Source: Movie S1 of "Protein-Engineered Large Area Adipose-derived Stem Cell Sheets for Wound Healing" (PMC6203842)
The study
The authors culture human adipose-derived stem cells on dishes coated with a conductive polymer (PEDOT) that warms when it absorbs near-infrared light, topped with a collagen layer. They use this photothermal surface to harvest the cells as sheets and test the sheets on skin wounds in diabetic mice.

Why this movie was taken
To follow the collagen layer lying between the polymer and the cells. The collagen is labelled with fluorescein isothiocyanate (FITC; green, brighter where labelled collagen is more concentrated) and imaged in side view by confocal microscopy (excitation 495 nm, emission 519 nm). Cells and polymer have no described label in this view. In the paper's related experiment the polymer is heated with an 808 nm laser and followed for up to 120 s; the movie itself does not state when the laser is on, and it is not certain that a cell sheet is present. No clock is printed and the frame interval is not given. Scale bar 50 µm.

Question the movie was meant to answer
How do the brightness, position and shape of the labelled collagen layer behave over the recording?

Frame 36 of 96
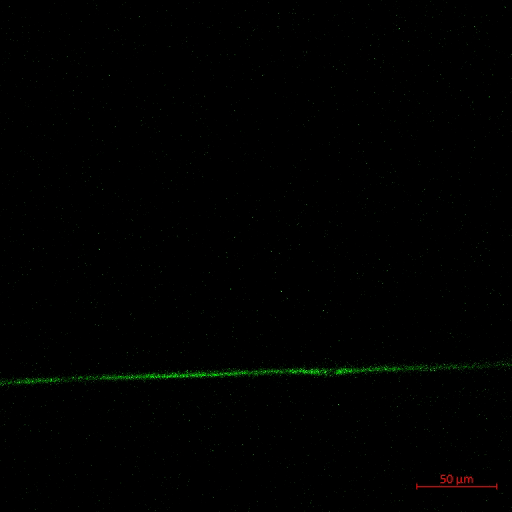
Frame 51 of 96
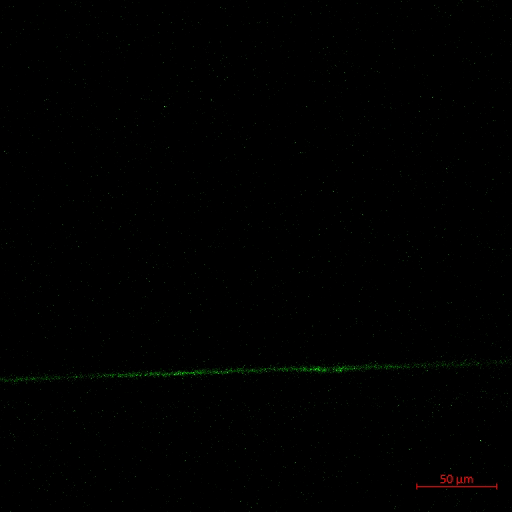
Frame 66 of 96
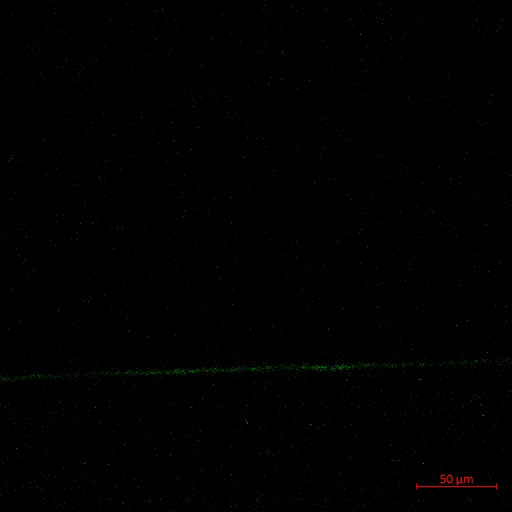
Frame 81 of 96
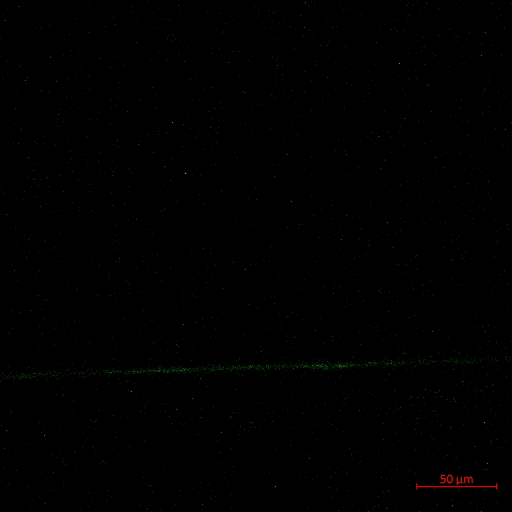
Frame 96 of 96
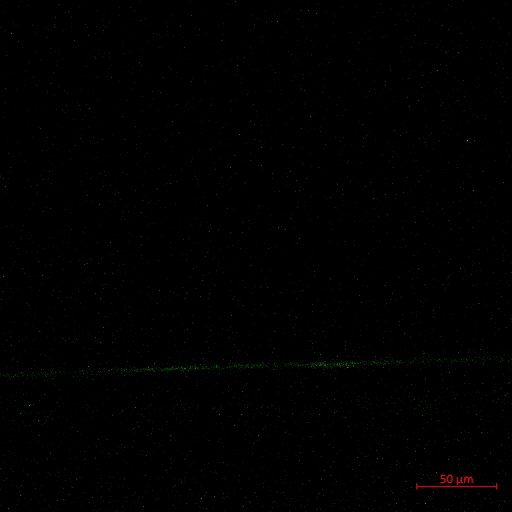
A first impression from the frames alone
A second faint layer stays nearly in place while the coat moves away. Measured in the notes: a very weak parallel band strengthens from about frame 31, stays nearly fixed, and its gap from the coat widens from about 18 to about 25 µm. It is barely visible at contact-sheet scale. Inference: if it is a physical surface in the same section, it supplies the missing reference and the coat separates from it, so whole-sample drift would not suffice. It could be the exposed support, label settled on an interface, or an optical ghost. A simple fixed-offset ghost should move with the coat, although other reflections need not.

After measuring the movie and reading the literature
A faint second line stays as collagen lifts
In one movie, while a glowing collagen layer fades and shifts about 8 micrometres, a very faint second line behind it grows two- to threefold brighter and does not follow it, but what that line is cannot be told from this recording.

What cannot be answered comes first. The movie has one fluorescence channel, no companion recording and no unlabelled-collagen control, so it cannot say what the faint second line is. It can say that the line exists and how it moves.

The movie contains 20 distinct images. In 11 of 11 images from frame 46 onward a weak band, parallel to the bright collagen coat, stands more than three standard errors above its local background. Only 1 of the first 5 images does so. The excess rises from 0.12 to 0.34 grey levels, in 28 of 32 column blocks. The increase is gradual; at frame 31, where the reader placed its start, it is still weak.

Meanwhile the coat loses nearly nine-tenths of its light and moves about 8 µm. The band does not follow. Its displacement is -0.25 times that of the coat (95% -0.75 to 0), and no bootstrap in any of five data subsets gives 0.75 or more. Synthetic bands of equal brightness, injected to ride with the coat, were recovered correctly, so the test could have seen that. The gap widens from about 19 to 24-25 µm. Rigid sample drift and a co-moving ghost are therefore excluded in this movie.

Several measurements speak against the simplest story of a bare, fixed support. The band creeps slightly the opposite way, and quiet images alone allow as much as -1.0. Its texture hardly repeats. Background also rises everywhere, in the mirrored window too. It gains only about 1% of the signal that the coat loses. It lies about 12 µm below the coat's initial lower edge, where the authors draw the polymer, although axial distortion from refractive-index mismatch or a thicker hydrated layer could change that distance.

The source paper, the nearest known work, reports fading and lifting of the collagen, up to 14.7 µm in 120 s, relative to a drawn line. Figs 1-3 and the supplement text were examined; the supplement's pictures could not be displayed. The second band is not mentioned. Seven searches found no such report. What is left as new is the unexplained band and its failure to follow the coat.

Verdict: observation confirmed in 1 of 1 movie. That whole-sample drift is not enough is supported. Exposed support, settled label and fixed-interface optics all remain possible. Reflection imaging and unlabelled collagen would decide. The value is mainly a caution about using a drawn reference line.

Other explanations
1. Optical signal at a fixed interface (reflected or scattered light, or dish autofluorescence), about 0.35. For: nearly fixed, weak, tail like that of depth aberration, background rising too. Against: constant excitation should not give a two- to threefold rise, and coat-fed light should fall with the coat.
2. Partial mirror image or refraction-related virtual image, about 0.1. For: opposite creep; quiet images allow v down to -1.0. Against: all images exclude v=-1 (-0.75 to 0), and the brightness rises while the coat dims.
3. Stray light or detector change creating the band, about 0.1. For: background rises 0.26 to about 0.36 at all heights above the coat and more below it, with block-like jumps at frames 66, 76 and 96; the mirrored window also rises, 0.27 to 0.47. Against: quiet images keep the band rise, and it is localised in depth.
4. Co-moving ghost: rejected. Unmasking from the coat's skirt, and noise: rejected.
5. Thermal refractive shift could contribute to the coat's 8 µm: not testable.
Dissolved label settling at the interface is a form of the best explanation; the band gains only about 1% of the coat's loss.

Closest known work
PMC6203842 (opened; nearest): same dimming and displacement of FITC-collagen under NIR. New here: a faint band behind the coat that does not follow it.
PMC7023522 (opened, passages): photothermal denaturation of gold-particle collagen gels and cell detachment; no second band in the passages read.
PMC4379090 (opened, passages): refractive-index mismatch broadens the axial response and shifts focus, distorting the z-axis scale; it could distort the 12 µm offset, but does not describe a second band.
Seven searches found no report of such a band; the authors' earlier fibroblast-sheet papers were not among the results.

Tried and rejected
Co-moving ghost (0 bootstraps at v>=0.75 in five subsets, with injected-band control). Noise and hot pixels. Background bursts as the whole cause. Coat skirt (window 20 px or more from the coat). Band texture as a landmark failed (0.10). Counting 96 frames as independent rejected. My first statement that simple mirror images were disfavoured is weakened: quiet images allow v=-1.0 at the interval edge. My first statement that the mirrored window stays near background is corrected: it rises with general background, 0.27 to 0.47, though without reaching the band's 0.42 to 0.92.

